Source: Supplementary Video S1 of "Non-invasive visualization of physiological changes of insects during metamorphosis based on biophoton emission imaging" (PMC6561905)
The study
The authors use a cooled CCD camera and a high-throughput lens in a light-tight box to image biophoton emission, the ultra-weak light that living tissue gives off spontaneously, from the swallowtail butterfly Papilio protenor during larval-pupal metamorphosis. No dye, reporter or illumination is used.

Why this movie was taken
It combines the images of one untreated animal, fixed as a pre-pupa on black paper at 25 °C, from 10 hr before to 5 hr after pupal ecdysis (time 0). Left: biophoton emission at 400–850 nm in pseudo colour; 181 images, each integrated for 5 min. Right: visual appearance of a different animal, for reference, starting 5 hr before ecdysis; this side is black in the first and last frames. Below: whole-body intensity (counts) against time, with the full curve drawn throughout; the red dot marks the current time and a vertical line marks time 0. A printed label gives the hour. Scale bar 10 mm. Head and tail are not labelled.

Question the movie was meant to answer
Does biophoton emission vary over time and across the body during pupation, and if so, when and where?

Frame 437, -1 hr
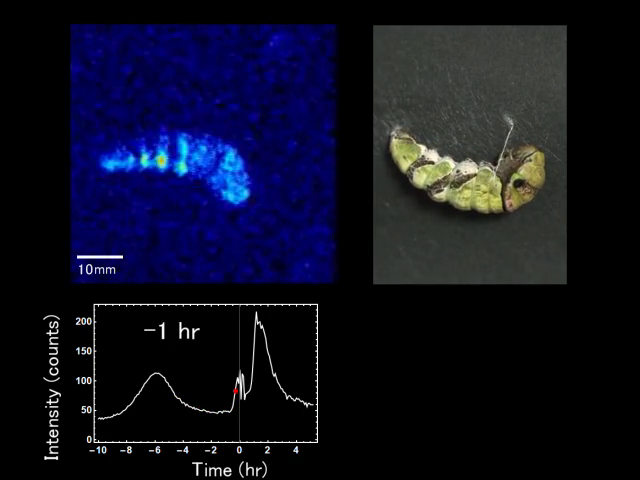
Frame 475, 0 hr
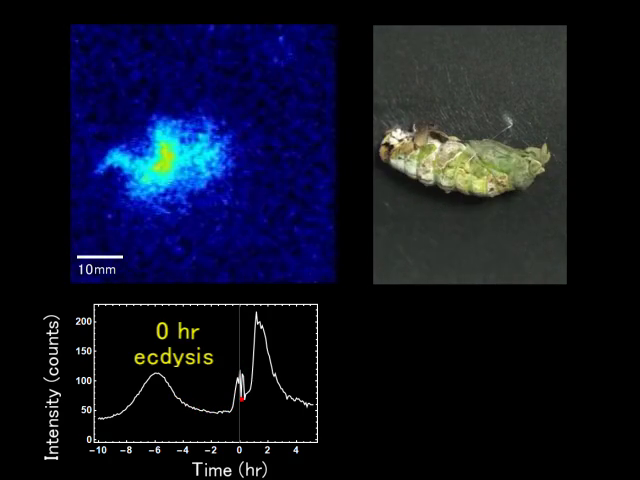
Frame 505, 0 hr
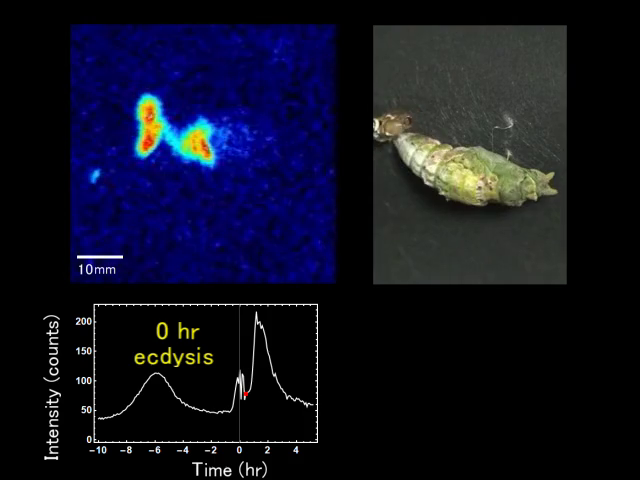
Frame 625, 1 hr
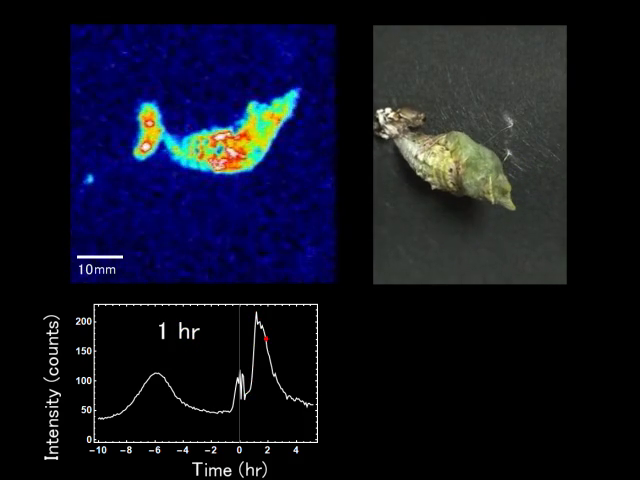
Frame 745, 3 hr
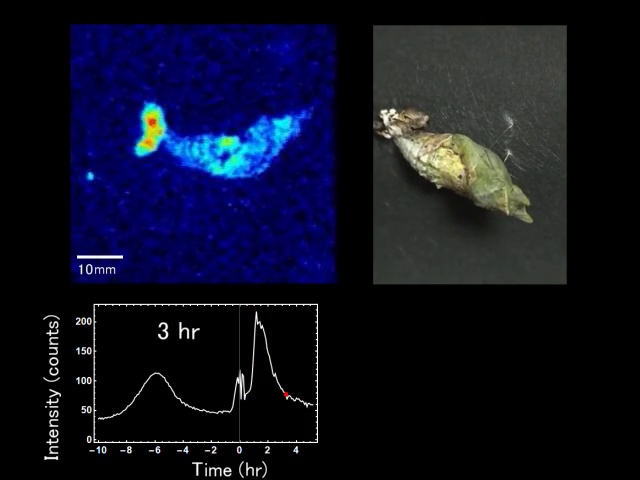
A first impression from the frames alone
Pupal burst runs tail to head, opposite to the order in which skin uncovers the body. Seen: the rear half is bright right after the skin separates, the mid-body and thorax surge next, and the head end fills in last. In the reference animal the skin opens at the thorax and slides tailward, so the front is exposed first. Inference: simple exposure to air would predict front first, so timing may be set by regional cuticle readiness. Alternatively, the sliding skin may wipe reactive moulting fluid onto the rear, giving an early rear glow without regional control. Motion blur makes early front values uncertain.

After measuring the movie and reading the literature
New pupa's rear glows first, then its front
After a swallowtail caterpillar sheds its skin, the rear of the new pupa glows at once while the front brightens about an hour later; this held in all four animals and the paper already says it, but a steady sweep from tail to head was seen in only one of four.

In all four animals the new pupa's rear is brighter than its front soon after the skin is shed, and the paper already reports this rear-then-front spread (Figs 1b and 2). A strict tail-to-head sweep, the bolder form of the finding, appears in 1 of 4 animals.

No experiment here tests cause: nothing was rinsed, peeled or chemically measured. One test I added, whether the same abdominal bands survive shedding in animal #3, was inconclusive.

In the main animal (#1) five body fifths reach half of their burst at 51, 55, 57, 62 and 71 min after shedding. The order holds when the colour scale is distorted, but on a widened area it softens to 56, 56, 61, 66 with the tail undefined. Summed front light stays low until about 50 min, so motion blur alone is not the reason for the dark front.

The other animals differ. In #2 the tail fifth lags the next one (59 against 41), then the front goes 66, 69, 74. In #3 the front goes 74, 70, 66, with overlapping intervals. In #4 it is flat at 62, 63, 61. With 5-min exposures and n=4, the defensible statement is that the rear tends to lead, by a variable amount. Even that lead is not separated by intervals in #4. The brightest early tenth is the third from the tail, not the tail tip, in all four.

The rear is also not first lit by shedding. Measured in each animal's own posture, rear light reaches 2.3 to 4.2 times baseline 5 min before ecdysis in 4 of 4, though the front rises too in 3 of 4. So early rear light after shedding may be carry-over from this phase; that is inferred. Moulting fluid left on the rear remains possible, because its enzymes stay active on new silkworm integument, but it cannot explain the rise before the skin moves.

The contrast with skin order is right in direction for the single reference animal. It carries little weight: the paper gives shedding as complete within 5 min, and a moth study about 4 min, while the burst comes 40-75 min later. Neither air exposure plus local delay nor regional cuticle readiness is excluded or shown.

The nearest paper opened is the source itself. What is left as new is modest: regional timing in all four animals, showing that the 'spread' is strictly ordered in one. Limits are compressed pseudocolour, hand-drawn axes, uncertain posture in #2, shed skin over the tail in #4, and masks clipping the body in a check.

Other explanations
1. True tail-to-head front of cuticle readiness. For: #1, and the front of #2. Against: strict order 1/4; #4 flat, #3 not in order. About 15% as a rule for these animals.

2. Skin smears reactive moulting fluid on the rear. For: the shed skin glows and fades over hours; moulting-fluid enzymes stay active on new silkworm integument (PMC5671992). Against: the rear is rising before the skin slides in 4/4 and rises again later. It still could supply part of the early rear light after shedding: about 25%. As the cause of the burst: under 10%. Untested.

3. Motion blur hides an early front. Against: widened-area sums stay low. Not fully excluded for head timing; about 10%.

4. Air exposure plus a region-specific delay. Not testable here; not excluded.

5. Shed-skin overlap and hand-drawn axes. They affect the tail fifths, mainly #4 and #2, and may contribute to the wide tail intervals.

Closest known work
Nearest: PMC6561905 (source; opened). Same rear-then-front spread, reported for one animal with two ROIs. What is left: five-region timing in four animals, showing strict order in 1/4.

PMC5671992 (passages opened): moulting-fluid prophenoloxidase stays active on new silkworm integument; no light or regional timing.

PMC8950211 (passages opened): diamondback moth pupal ecdysis takes about 4 min, skin splits at the thorax and is pushed back; no light.

PMC7029472 (passages opened): fly tanning after emergence is controlled through neurons rather than by bursicon acting directly on epidermis; the passages give no tail-to-head tanning order. PMC2942807: search listing only, not opened.

Searches for other insect biophoton imaging listed only the source; abstracts-only search, so absence is weak evidence.

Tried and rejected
Went against my reading: #1 is graded (ten-bin rho 0.92) and #2 too (0.82), versus -0.03 and 0.47 in #3, #4; bins are not independent, so p-values are not used. Front pixel rho 0.49, 0.06, -0.26, -0.10. Front light also rises before shedding in 3/4. Band persistence in #3 inconclusive, so my earlier statement that bands persist is dropped. My earlier '2 of 4 tail to head' is narrowed to 1 of 4 strict, since the tail fifth of #2 lags the next one.

Fixed pupal masks miss the body before shedding in #2, so pre-shedding values there are not used; a check replaces them. The clock of a check placed the #1 blur at -0.25 h; a check aligned each animal to its own blur. Whole-image totals were only a moderate check on colour inversion.

